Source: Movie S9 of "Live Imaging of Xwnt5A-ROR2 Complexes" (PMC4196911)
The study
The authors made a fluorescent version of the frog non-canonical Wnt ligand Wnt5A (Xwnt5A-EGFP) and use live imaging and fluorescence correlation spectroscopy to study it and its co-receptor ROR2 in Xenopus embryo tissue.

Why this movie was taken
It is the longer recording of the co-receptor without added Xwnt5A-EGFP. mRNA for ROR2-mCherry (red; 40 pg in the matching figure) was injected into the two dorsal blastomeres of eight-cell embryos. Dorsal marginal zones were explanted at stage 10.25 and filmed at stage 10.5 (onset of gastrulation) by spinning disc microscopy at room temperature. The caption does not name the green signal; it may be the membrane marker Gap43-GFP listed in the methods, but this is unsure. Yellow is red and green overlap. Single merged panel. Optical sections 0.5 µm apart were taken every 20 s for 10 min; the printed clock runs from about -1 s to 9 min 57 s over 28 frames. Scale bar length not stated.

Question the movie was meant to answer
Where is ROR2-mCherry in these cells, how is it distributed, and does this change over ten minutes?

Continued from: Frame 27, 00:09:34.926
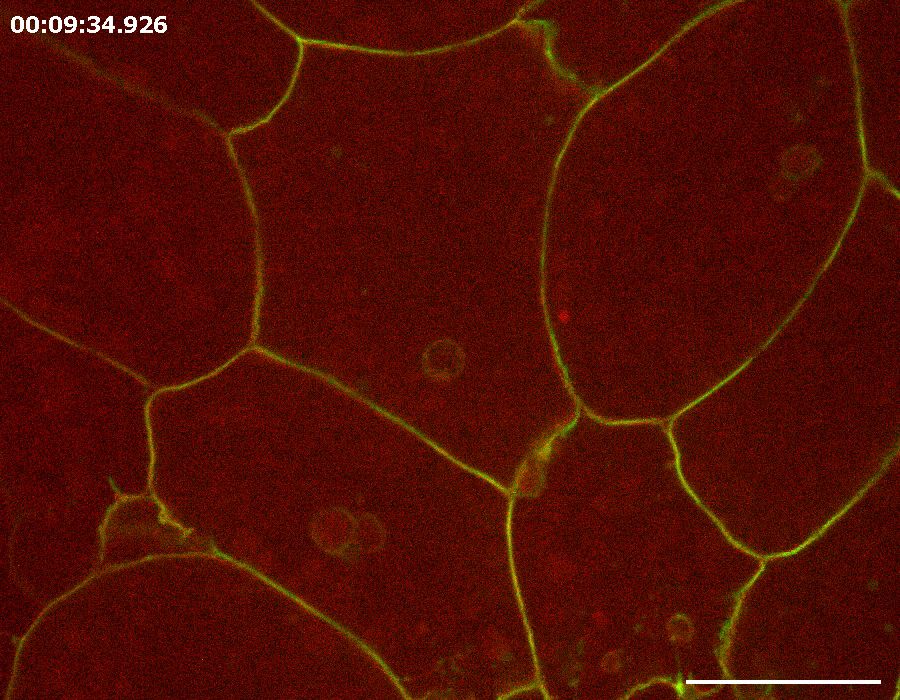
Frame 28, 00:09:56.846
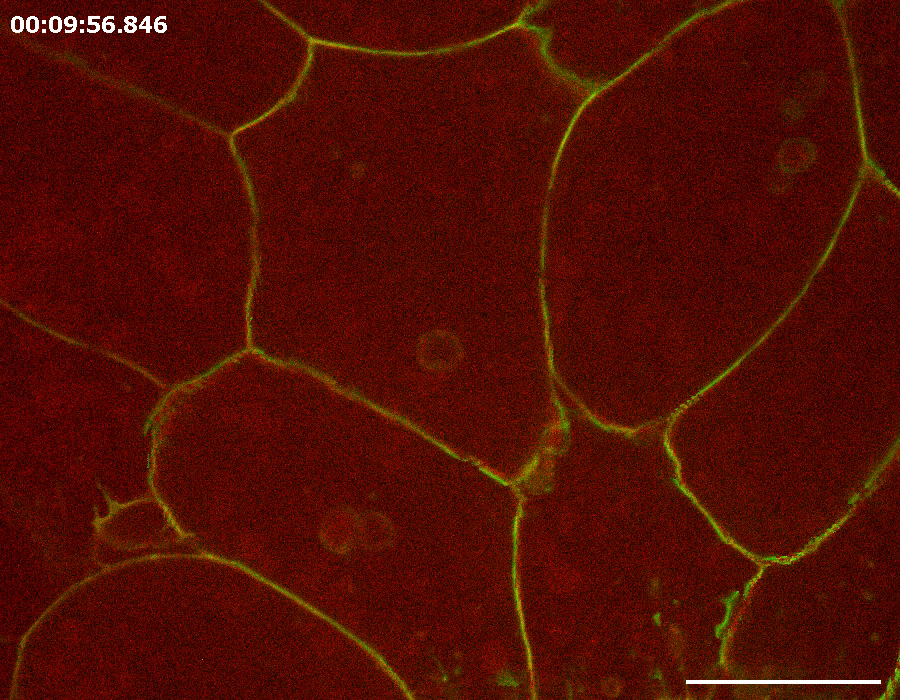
The cells loosen or slacken at their corners again as the recording ends, while ROR2-mCherry remains a continuous coat. At the central vertex, the membranes now separate around a narrow triangular space, and faint membrane frames another opening at the right-hand vertex. Similar, smaller openings closed earlier, so these are probably transient adhesion or tension changes, although a tilted membrane cut at another level could look similar.

The rounded body now shows a small receptor-rich pocket near the central vertex and a lower compartment carrying relatively more of the second label, so it is still a changing membrane structure. At the lower left, the enclosed pocket has shrunk. In the lower central cell, second-label bodies return as the vesicle rim fades, favouring a shift in section over trafficking.

Several contacts show ROR2 beside the second label, most likely from movement between exposures. Over ten minutes without added Wnt5A, ROR2 reached the membrane and stayed spread along moving contacts, forming no stable clusters; neighbours did not exchange.

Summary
ROR2-mCherry reaches the plasma membrane of these dorsal marginal zone cells and coats almost every contact, alongside the probable membrane marker. The coat stays continuous from 0 to 9:57 while the contacts deform. Thin protrusions or folds turn over within about 20–90 s: a branched process in the lower central cell was present from the start, joined the contact above by 0:43 and was gone by 1:49, and the lower-left edge kept renewing threads and sheets. That process carried ROR2, but relatively less than the contact. The junction between the central and right-hand vertices shortened by 4:24, recovered by 5:09 and stayed within that range. Corners opened at 5:09 and closed within about a minute, opened slightly again at 8:07 and 9:13, and opened most widely at 9:57.

The short lower-left contact fluctuated but more than doubled by 8:29, and the contact below the central one lengthened by about three-quarters by 9:35. Uneven tension, explant relaxation or changing section depth could contribute. I saw no neighbour exchange, so intercalation is not shown. On the contacts both labels dim by roughly half, ROR2 mostly in the first four minutes, probably through bleaching.

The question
ROR2-mCherry lies mainly at the plasma membrane, with some on vesicle rims and protrusions. It is spread along contacts as a near-continuous band, and this pattern does not change over ten minutes. The frames at 0:00, 3:18, 6:39 and 9:57 show this best. Receptor-rich flecks come and go: none at least 1.8 times as bright as its surrounding contact could be followed for a minute. The receptor-rich interior of the rounded body, strongest at 0:00–2:11 and weaker later, was not a cluster on a contact.

The movie answers clearly for clusters large enough to resolve, but only partly overall. Smaller or very brief clusters could be missed, bleaching prevents judging receptor amount, and endogenous Wnt may be present. In the ten-minute companion recording with Xwnt5A-EGFP, by contrast, dozens of bright ROR2 foci coincide with ligand and last a minute or more, though expression and exposure may differ. Later work likewise reports uniform ROR2 in animal caps without Wnt5a, and clusters within minutes of adding it to dorsal marginal zone explants (PMC6821757).

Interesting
1. The rounded body in the central contact persists for ten minutes while its compartments swap size, flatten and re-form. It could be paired blebs or trapped intercellular fluid. I am fairly sure it is deformable, but unsure of its identity. Extracellular dextran, z-stacks and an actin reporter would test this.

2. Two lower contacts lengthen overall while nearby junctions fluctuate. This could be early tissue deformation or simple explant relaxation. I am confident of the lengthening in this plane, less so of its cause. Longer three-dimensional tracking, laser cuts of junctions and Rho-kinase inhibition would help, as would explants without ROR2 overexpression.

3. The large vesicle in the large central cell keeps nearly the same size, but its rim changes composition: the second label falls by about 60% while ROR2 does not fall, so their ratio rises from about 0.2 to 0.6, whereas on contacts it stays near 0.5. Bleaching or defocus alone should dim ROR2 too, so the marker may leave this membrane, or receptor may arrive, as an endosome matures. This is one vesicle; another in the upper-right cell shows no such shift. Dextran uptake, Rab5 and Rab7 markers, z-stacks and lower mRNA doses would test it, with uninjected cells to control for autofluorescence.

